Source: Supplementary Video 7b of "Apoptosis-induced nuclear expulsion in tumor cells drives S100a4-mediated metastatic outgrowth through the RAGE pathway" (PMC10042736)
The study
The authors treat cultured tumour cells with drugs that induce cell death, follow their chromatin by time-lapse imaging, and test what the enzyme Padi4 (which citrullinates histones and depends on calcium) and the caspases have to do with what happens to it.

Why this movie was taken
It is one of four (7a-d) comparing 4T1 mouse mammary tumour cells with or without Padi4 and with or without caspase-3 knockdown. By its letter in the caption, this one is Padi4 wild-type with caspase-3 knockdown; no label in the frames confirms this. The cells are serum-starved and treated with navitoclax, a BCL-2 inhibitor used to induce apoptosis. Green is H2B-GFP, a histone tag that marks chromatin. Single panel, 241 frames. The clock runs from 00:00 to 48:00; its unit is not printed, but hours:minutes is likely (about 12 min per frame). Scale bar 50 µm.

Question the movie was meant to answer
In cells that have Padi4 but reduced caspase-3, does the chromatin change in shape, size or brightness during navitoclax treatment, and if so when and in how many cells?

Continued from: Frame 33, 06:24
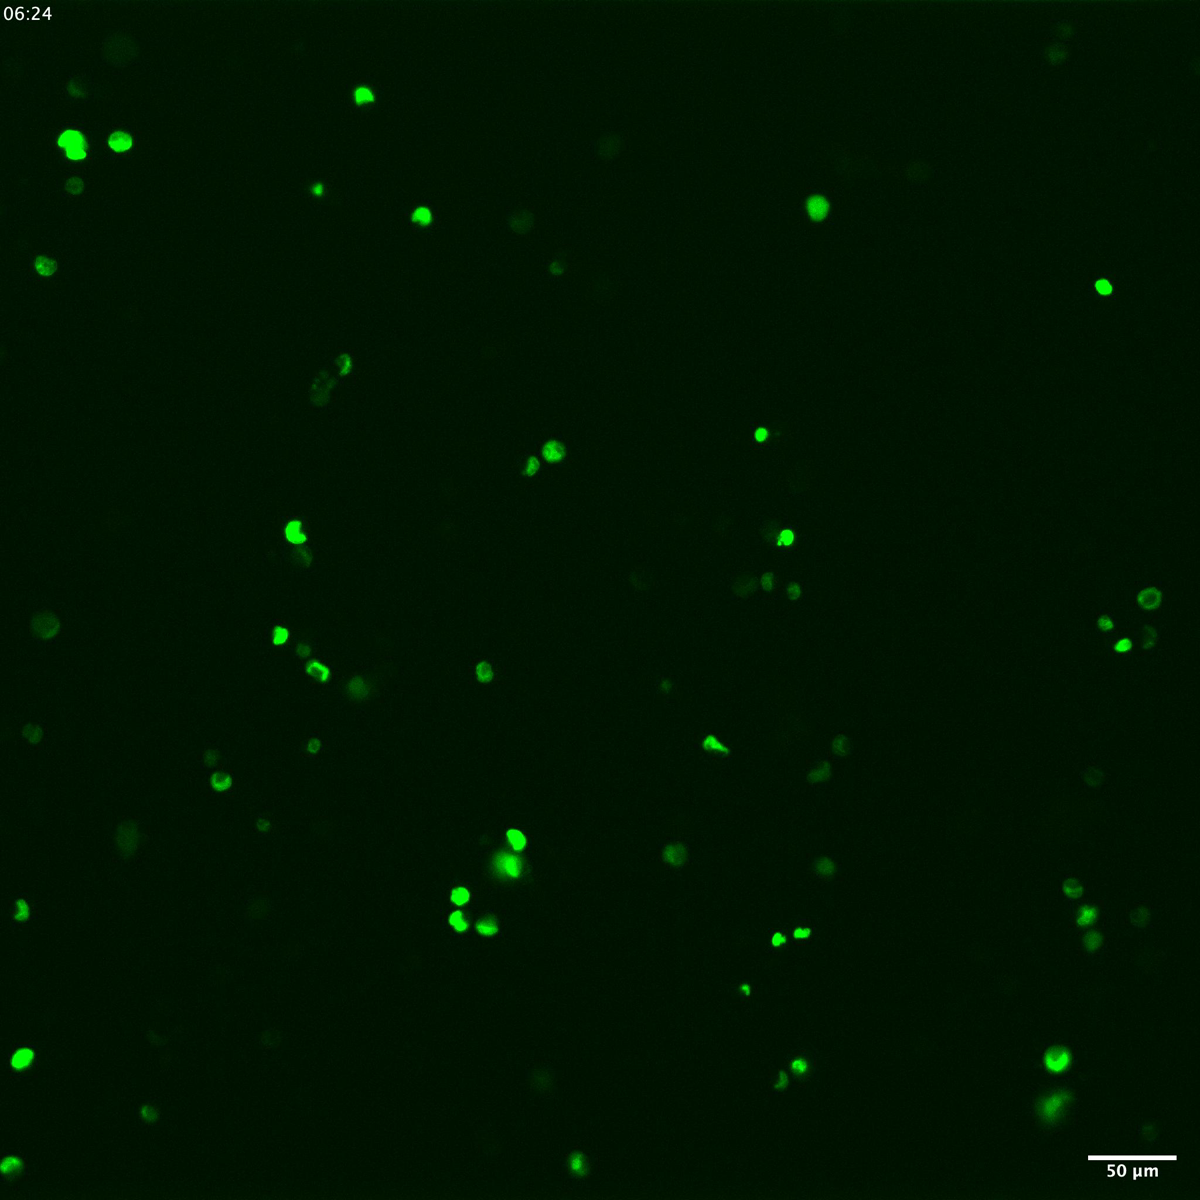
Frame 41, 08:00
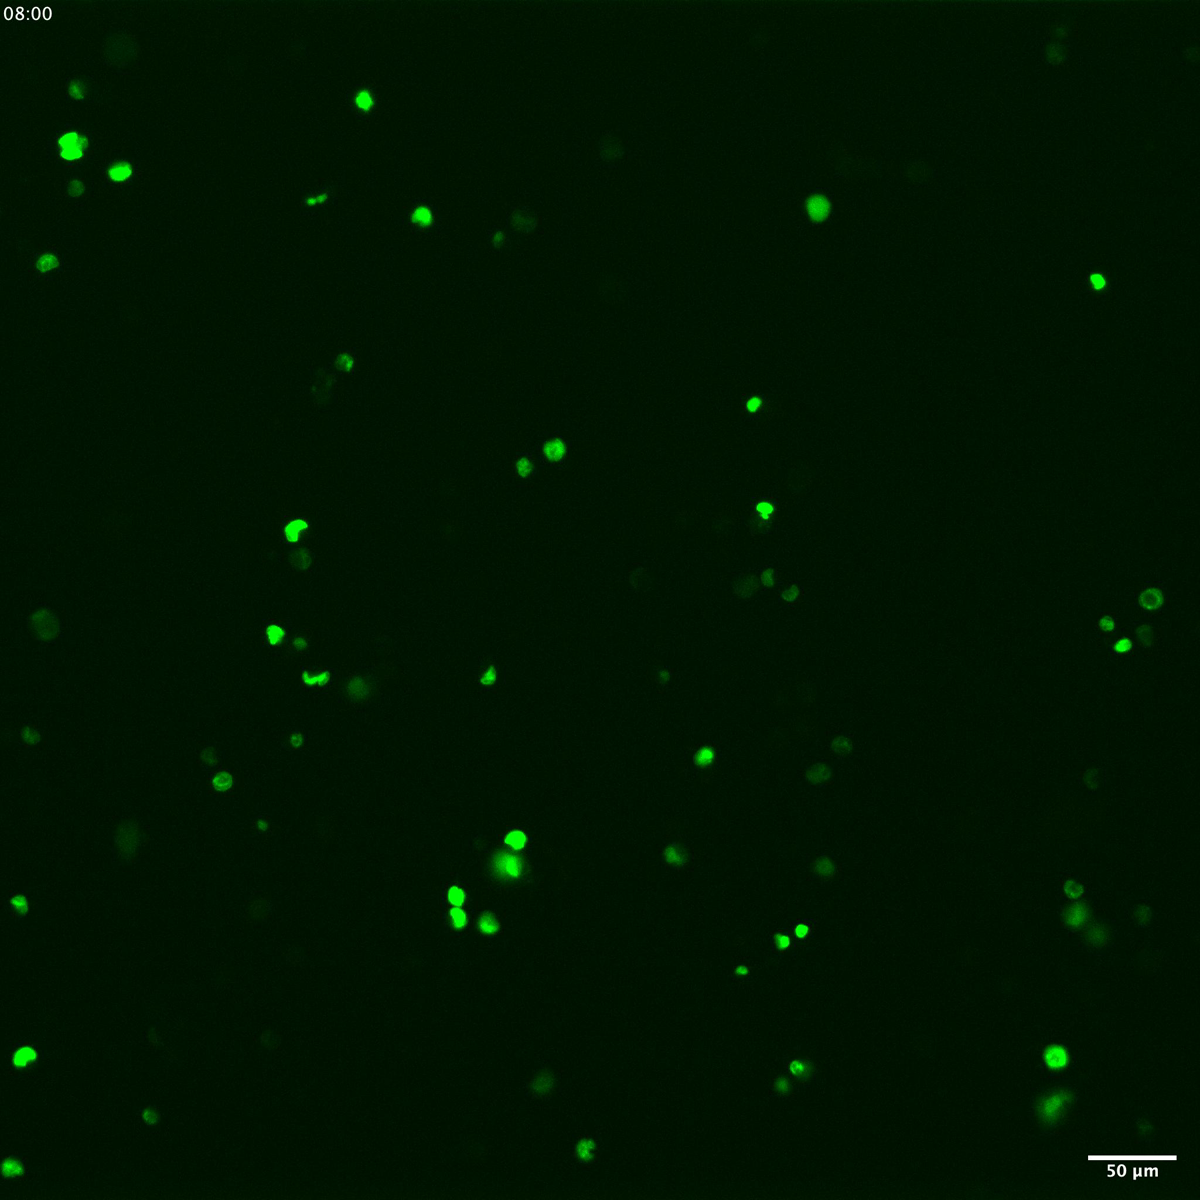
The loosened nucleus in the upper left keeps losing H2B-GFP signal: its mottled oval is now barely visible while its neighbour stays clear. Continued dimming without obvious further enlargement supports a disrupted dying cell more than a brief tilt. Histone loss, digestion or further dispersal could explain it, though drift out of focus remains possible.

Two more nuclei may be expanding. In the lower-right cluster, the middle and lower nuclei become smooth and hazy from about 07:12, and each is now around 15 µm across, compared with roughly 12 µm before. The nucleus just above keeps a crisp edge, so only these cells have changed, either by chromatin loosening or by lifting off the focal plane.

Elsewhere chromatin stays compact as cells deform. The central traveller's nucleus goes from wedge to compact to bent to rounded, while another, left of centre, stretches into a thin curved band. The small upper-left nucleus becomes a narrow dumbbell only by 08:00; squeezing during movement is likely, but early fragmentation is possible.

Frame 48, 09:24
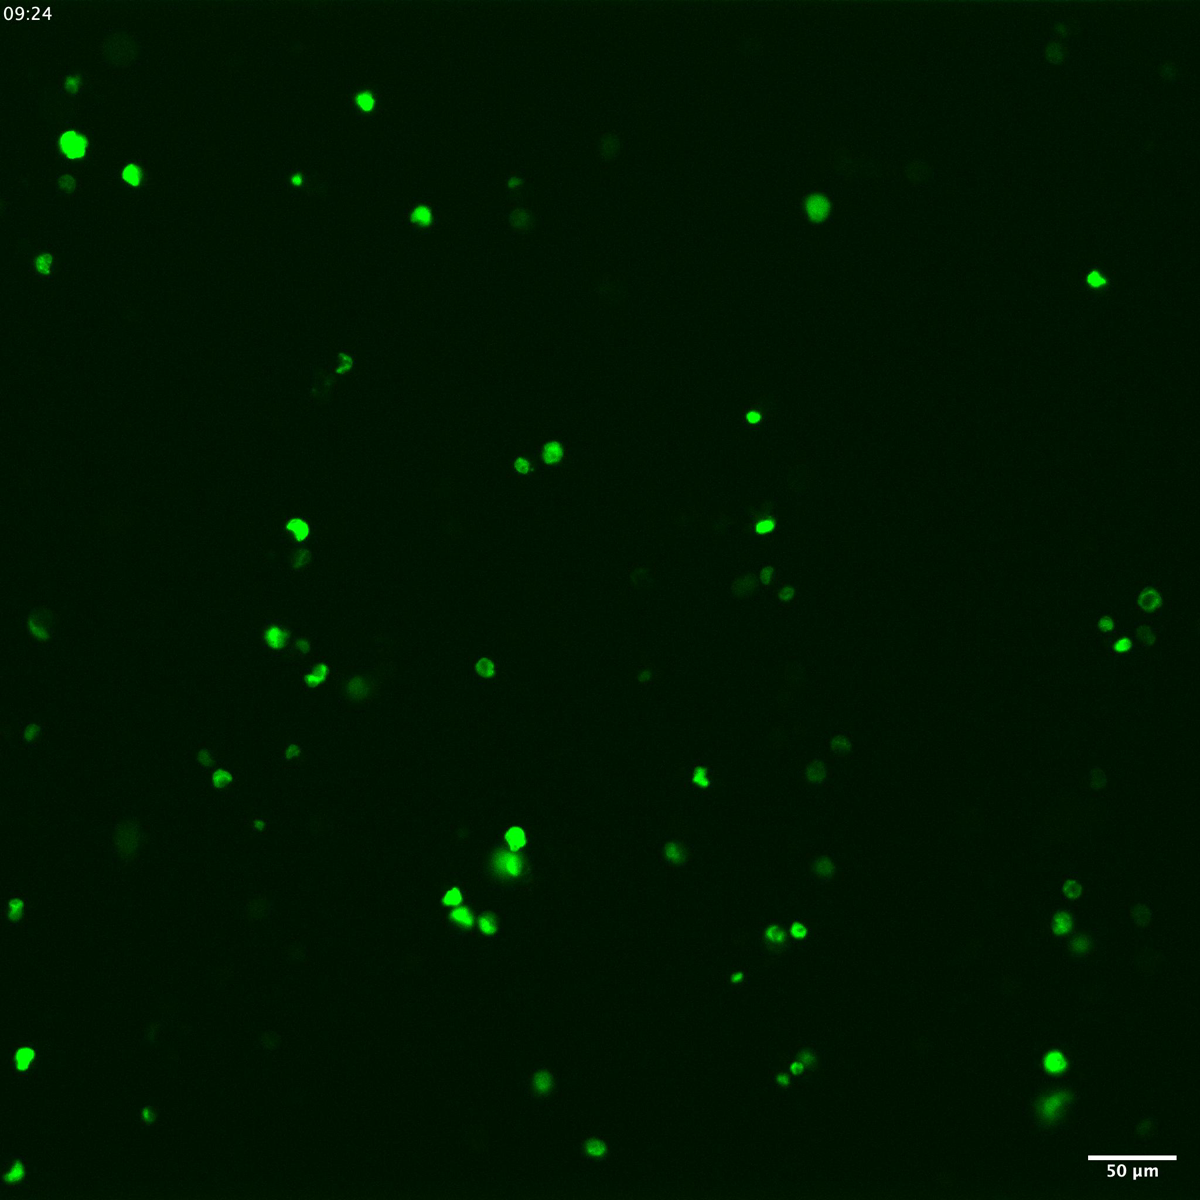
Two cells now soften their chromatin abruptly, within about 24 minutes, and stop moving as they do so. Left of centre, a bright, lobed nucleus that had been changing outline becomes broader and patchy between 08:24 and 09:00. In the pair right of the lower centre, the left nucleus is compact and lobed at 08:24, rounder and dimmer by 08:36, and about 12-13 µm wide by 09:00 compared with 9 µm. Its total signal does not fall, and its partner stays small and sharp, so the same H2B-GFP fills more space in this cell alone. Loss of contractility together with chromatin spreading suggests that each cell is dying. Padi4 activated by calcium entry could loosen the chromatin, as could passive swelling; neither is reported here.

Others still behave as contractile cells. The upper-left dumbbell nucleus collapses into one small body, stretches again by 08:24, then is single once more, which supports squeezing over fragmentation. The curved nucleus left of centre shortens into a compact, lobed body.

The haze in the lower-right cluster was probably defocus for the middle nucleus, which shifts and regains a sharper, mottled outline about 12 µm across. The dispersed upper-left nucleus stays faint.

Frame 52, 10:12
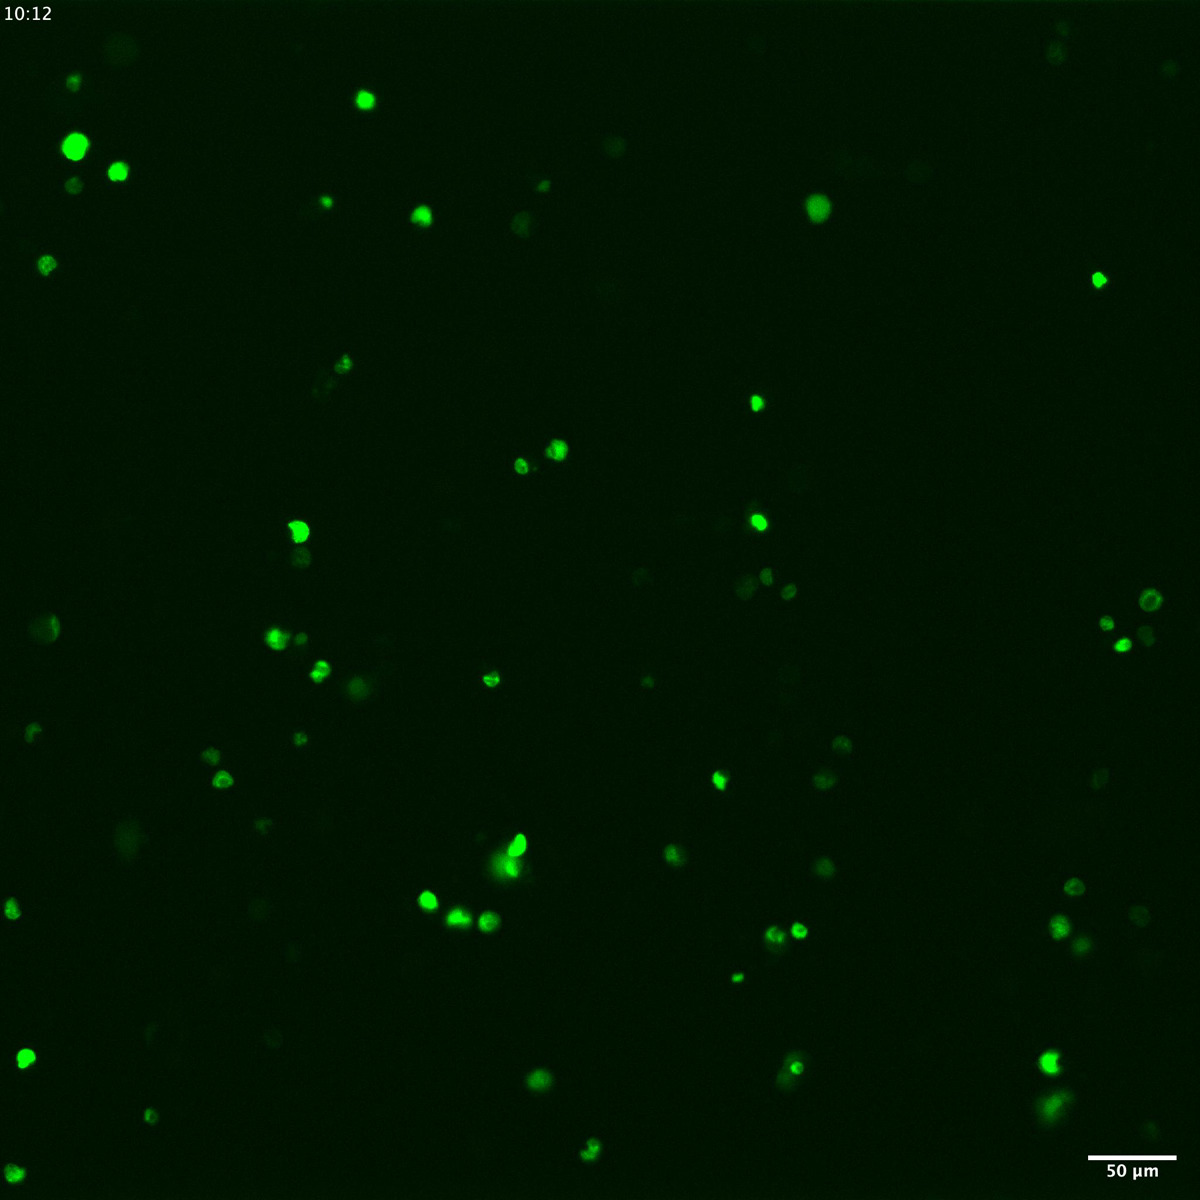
Another site of possible chromatin loosening appears in the lower right-of-centre trio, below the notched pair. Three distinct nuclear bodies are still visible at 09:36. By 10:12 a compact bright one remains, while the two beside it have become a dim, mottled haze spanning roughly 15 by 24 µm. The core stays sharp, so a general focus shift is unlikely. One or both cells might be decondensing chromatin after membrane failure, but two dim cells sliding together or lifting out of focus would look similar, so it needs to persist.

The nuclei that softened around 08:36, left of centre and in the notched pair, keep their broader outlines and their places, which favours a lasting change over a turn. In the lower central cluster, the left-hand nucleus also widens and loses its sharp edge by about 10:00.

Elsewhere, chromatin stays compact while nuclei deform reversibly. Right of centre, one becomes a dumbbell and another trilobed at 09:48, but both are single bodies by 10:12, as expected from cytoskeletal squeezing. In the lower central cluster, one cell shifts rightward, then reverses about 24 µm away from its neighbours in 24 minutes, so its motility machinery still works. Softening thus comes one cell at a time.

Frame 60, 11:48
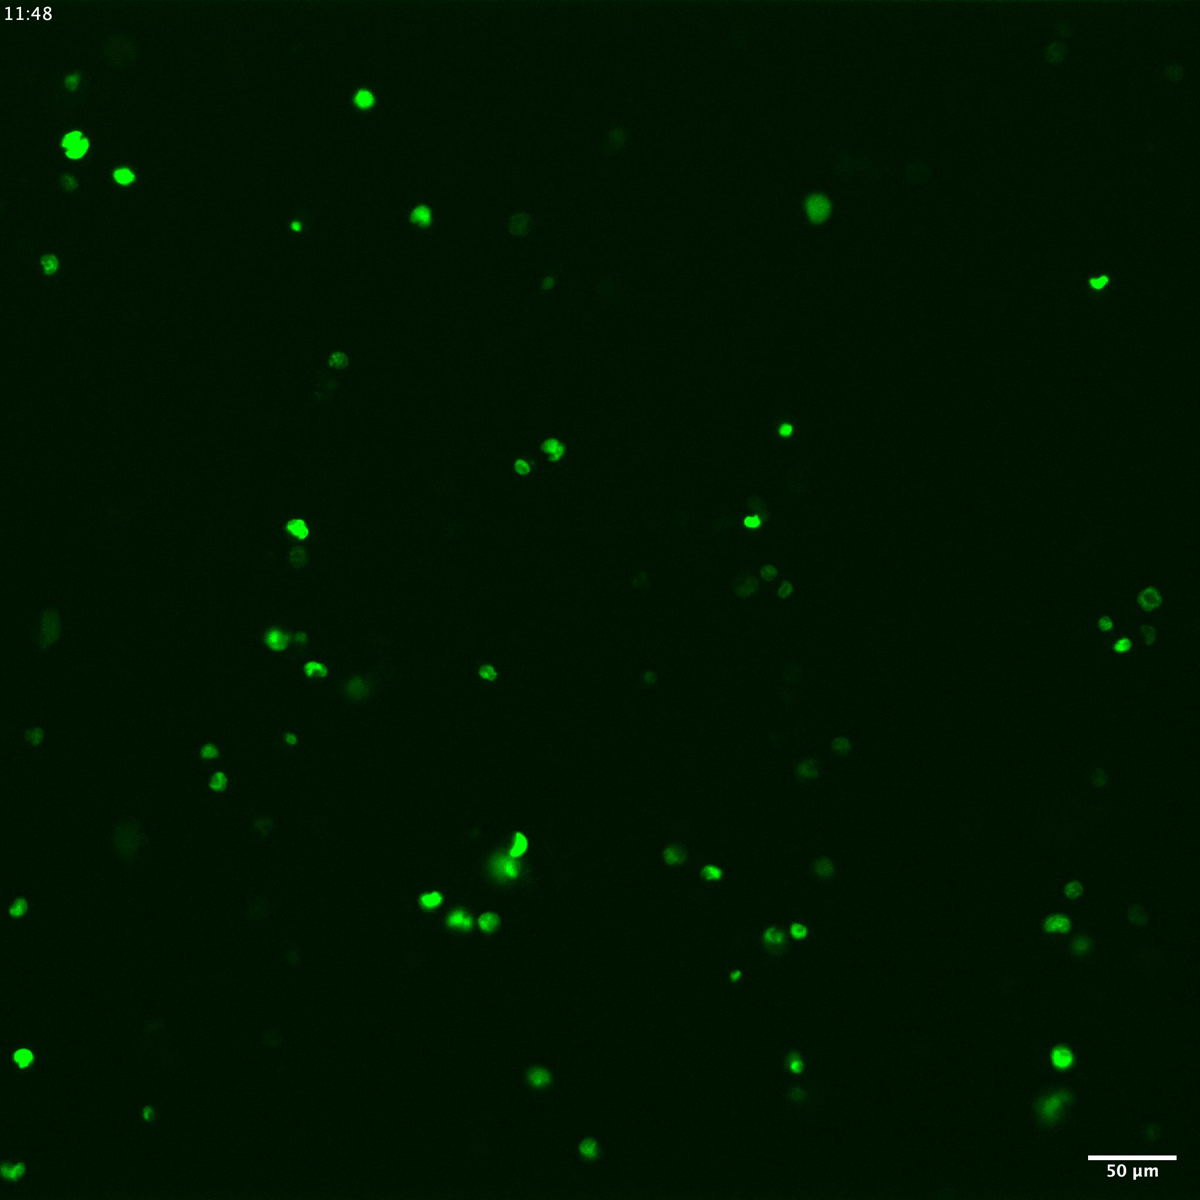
A nucleus near the left edge has probably lost its condensed chromatin, in a single 12-minute step. Through 10:36 it shows a bright crescent on one side of a dim disc, and the crescent keeps changing sides, so the cell or its nucleus is still turning. At 10:48 the crescent is gone and an even, dim oval remains, about 12 by 22 µm by 11:48, fixed in place. The total signal falls by about a fifth, so most of the H2B-GFP has spread rather than left. Padi4-driven loosening after calcium entry would fit, but so would passive swelling or partial histone loss.

The haze in the lower right-of-centre trio resolves into two outcomes. Two compact nuclei keep moving around each other, whereas the third becomes a dim, blurred body below them by about 11:00 and stays there, so one of the three cells has probably decondensed its chromatin and the rest of the haze was overlap.

Most chromatin stays compact, and some cells still crawl. One right of centre travels about 50 µm in an hour, its nucleus bending, then largely stops by 11:24. Another lobes twice while moving, then becomes one small round body, as squeezing would predict. The large upper-left nucleus shows a deep cleft only at 11:48, too recent to call fragmentation.

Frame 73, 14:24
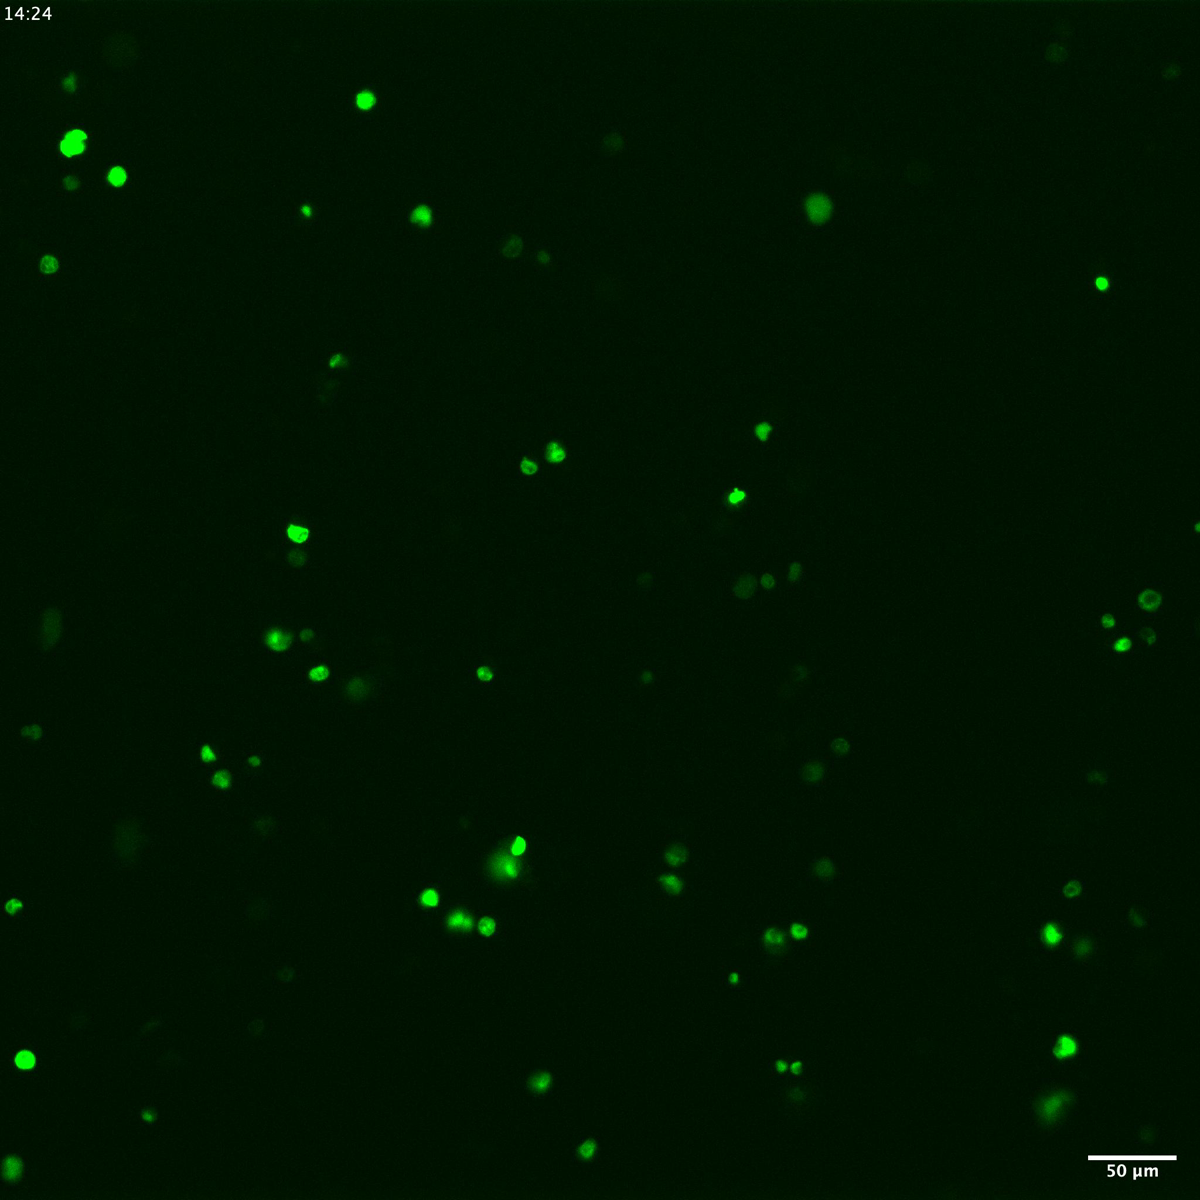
Fewer of these cells now behave as motile, contractile cells: about 40% of the trackable nuclei still move or change outline, compared with about 60% in the first four hours. The left-edge nucleus stays a dim, even oval of about 12 by 22 µm, as it has for around three and a half hours. A tilting cell would probably have changed by now, so this supports lasting chromatin loosening that has stopped expanding. It does not say whether Padi4, swelling or histone loss caused it. The softened nuclei left of centre and in the notched pair also stay fixed and broad, the dispersed upper-left remnant stays faint, and the isolated bright nucleus toward the upper right has widened to about 18 µm.

In the lower right-of-centre trio, the two compact nuclei, each roughly 5-7 µm across, lie clearly apart by 14:24. They were separate before, so they are neighbouring cells rather than fragments of one nucleus. The large upper-left nucleus keeps its lobes without breaking apart, so its cleft is probably not fragmentation.

Below centre, a cell moves about 24 µm to its neighbour by about 13:12, then stops, its nucleus softening slightly. The bright half-moon nucleus in the lower central cluster narrows to a smaller oval, by turning or condensing.

